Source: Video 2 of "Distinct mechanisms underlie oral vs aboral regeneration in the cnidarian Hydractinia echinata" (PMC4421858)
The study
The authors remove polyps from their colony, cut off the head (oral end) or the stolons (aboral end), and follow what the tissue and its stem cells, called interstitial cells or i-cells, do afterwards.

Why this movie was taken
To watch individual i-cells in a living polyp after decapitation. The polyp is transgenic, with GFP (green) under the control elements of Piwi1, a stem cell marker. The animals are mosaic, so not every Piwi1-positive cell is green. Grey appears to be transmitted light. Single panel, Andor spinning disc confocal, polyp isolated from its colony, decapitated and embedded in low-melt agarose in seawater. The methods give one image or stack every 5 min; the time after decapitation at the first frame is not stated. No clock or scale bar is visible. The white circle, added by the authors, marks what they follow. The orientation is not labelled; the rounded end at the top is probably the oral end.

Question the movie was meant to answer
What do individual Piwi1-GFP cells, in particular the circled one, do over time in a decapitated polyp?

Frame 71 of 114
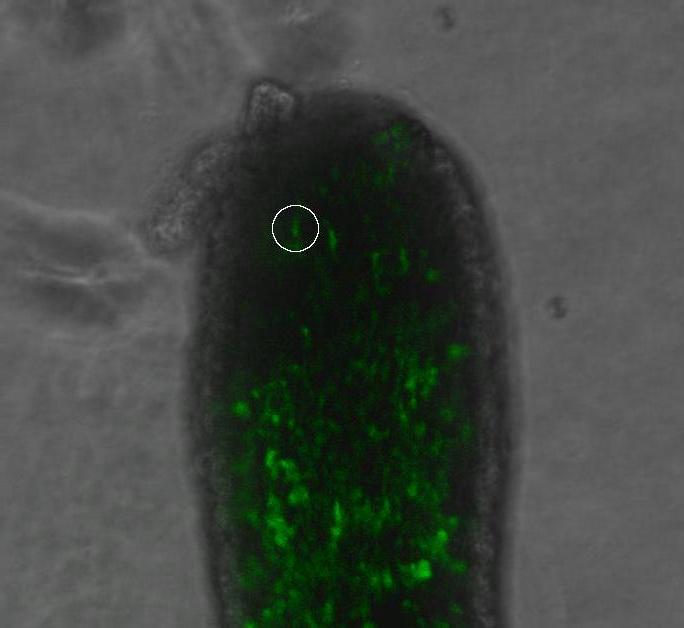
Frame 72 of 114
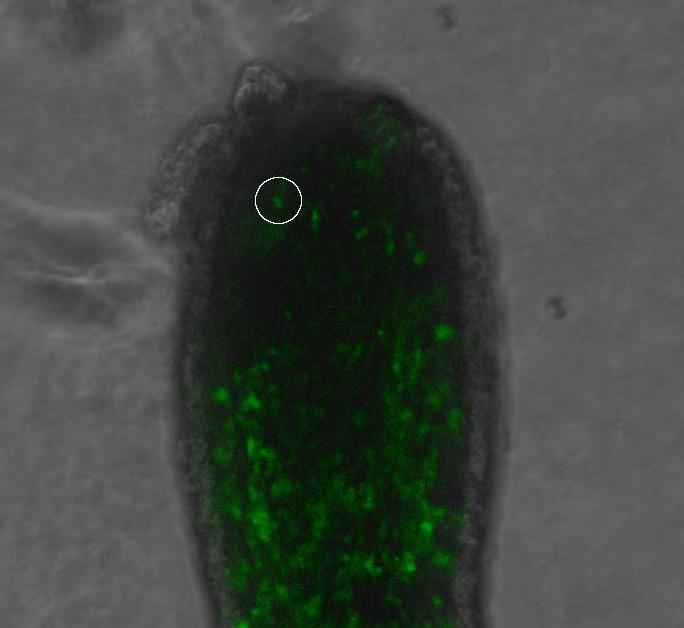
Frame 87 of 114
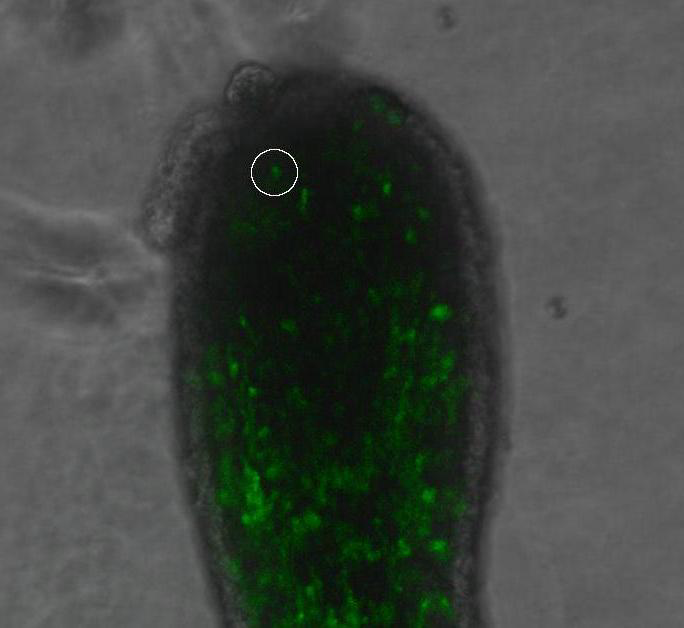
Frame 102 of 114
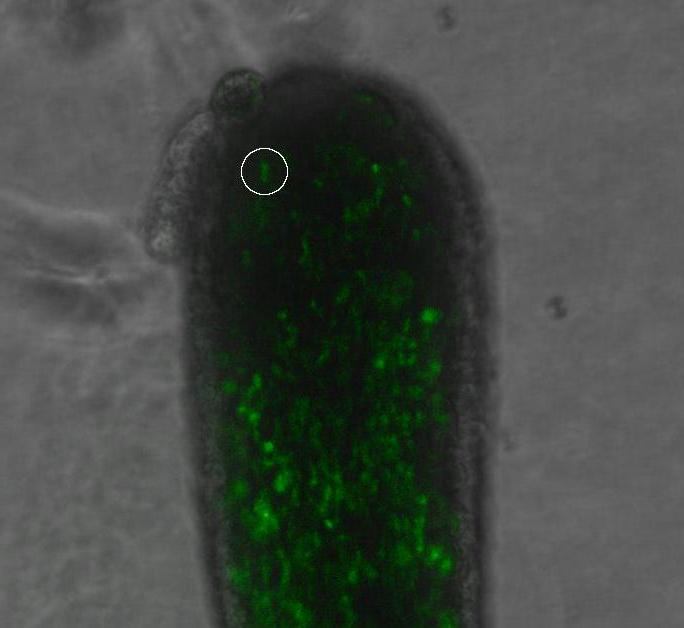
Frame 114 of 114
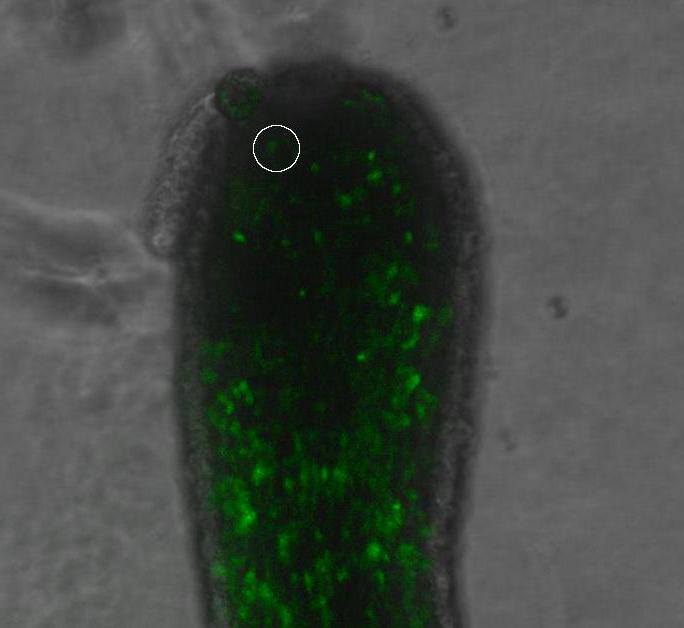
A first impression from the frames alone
An uncircled Piwi1-GFP cell also seems to climb orally in bursts, out of step with the circled cell. Seen: I measured this cell against the large, stationary bright cell at the oral fringe of its own flank. It seems to gain ground in steps: a rise over frames 71-75, a plateau to about frame 81, a small step by 84, a plateau to about 91-94, then a step of roughly two cell diameters by 97. Its lead then stays almost constant until about frame 110. Between frames 94 and 101 the circled cell slightly loses ground on the same reference, so a uniform axial stretch of the wall does not explain both. Inference: burst-and-pause travel may belong to a minority of i-cells, each with its own timing, and not only to the cell the authors chose. Limit: several similar cells lie nearby and sampled frames may swap identities, especially before frame 81.

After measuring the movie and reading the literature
The second cell's last jump is probably cell division
One uncircled glowing stem cell in the regenerating polyp does shift once towards the wound by about one cell length, but its larger later jump is probably the cell rounding up and splitting in two, with only the upper of the two ending up ahead.

The first reader saw an uncircled Piwi1-GFP cell climb towards the wound in steps, out of time with the circled cell, and proposed burst-and-pause travel. Two things cannot be tested here: division itself, because there is no nuclear label or z-stack, and the cause of any step. I followed this one cell from frame 71, against the fringe cell and other GFP cells at similar height.

Of its three steps, one survives as local movement of a single cell. The rise at 71-75 is mostly the column re-extending after a contraction at frame 70, since neighbours rise too. At 81-85 the cell gains 15.7 px, about one cell length, on a neighbour against which the circled cell and another neighbour stay flat (-3.4 and -0.6 px). The intensity centroid gives the same result (17.1 px), so a change of shape alone does not explain it. A fourth neighbour, poorly tracked, gives a less clean picture. One stride in one cell could still be ordinary crawling.

The largest step, by frame 97, is most likely a division. The cell becomes round and about twice as bright at 90-92, lengthens at 95 and shows two peaks at 96; two spots are then present in all 19 frames to the end. The lower spot stays near the old position, so their midpoint moves much less than the upper spot that seemed to jump. The circled cell gives the same sequence at 51-59, and the authors show it as a division in Fig. 5G.

Some measurements speak against this. A faint peak lies 17-19 px above the cell at frames 84 and 88, although it is lost at 90-95. The two later spots together hold less signal than the rounded cell. A third cell was round and bright but had no clear outcome, so two of three such cells clearly became two spots; roundness alone is not predictive. I therefore put division at 0.8 and a second cell coming into focus at 0.15.

The plateau at 85-94 would then be partly the pause around mitosis. This matches the paper's statement that some migrating cells stop, complete mitosis and resume as two daughters. The figures opened show only the circled cell. In Video 1 an uncircled compact cell stays nearly still while the circled one approaches, but steps and division cannot be tested there.

What remains is a second likely instance of a reported behaviour and one measured step in one cell. It does not establish a burst-and-pause mode. Divisions need to be marked before speeds are read from such tracks, because following the leading product creates an apparent jump.

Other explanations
(a) One cell makes a true jump at 94-97: against, because a second spot stays near the old position in all 19 frames 96-114. 0.04.

(b) A second cell enters focus above P, or identities swap. For: faint peak 17-19 px above P at 84 and 88, single visible plane, focus changes, signal drop between 95 and 96. Against: that peak is gone at 90-95 and one body lengthens into two lobes. 0.15.

(c) Column stretch or bending: explains most of 71-75 and part of the changes on R at 93-101; not 81-85, where M, Q and C stay flat. As sole cause of the later events, below 0.03.

(d) The 81-85 step is one ordinary crawling stride rather than a distinct burst mode: not separable at this sampling. The centroid test shows that it is not only a change in cell shape.

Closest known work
PMC4421858 (opened; the source) is the nearest: same sequence, stop-divide-resume, stated for 'some migrating cells' and shown for the circled cell. Left as new: a second, uncircled likely instance (1 cell), and one measured step of about one cell length before it (1 cell, 1 event). PMC9173746 (opened by keyword): time-lapse of Hydractinia reporter cells; progenitors migrate orally, RFamide neurons stay stationary and do not divide; no i-cell step analysis in the passages read. PMC10234598 (opened by keyword): migratory i-cells in single-cell grafts; no movement timing in the passages read. Four searches returned no track-level burst-and-pause study of cnidarian i-cells.

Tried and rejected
The fringe cell as sole reference was rejected: it sits on one flank and does not remove column stretch. Its automatic track before frame 71 jumps between objects and was not used. Neighbour N as reference was only partly usable: its track fails before 81, and it appears to lose about 60 px aborally over 95-105, with uncertain identity; no claim made. Q as a third division was rejected as unproven: it is round and bright at 78, then dims to weak spots at 80-81, so signal is not conserved. My first statement that nothing lay above P beforehand was too strong: it rested on a threshold, and a check finds a faint peak there at 84 and 88. The tip measure in Video 1 was too noisy.

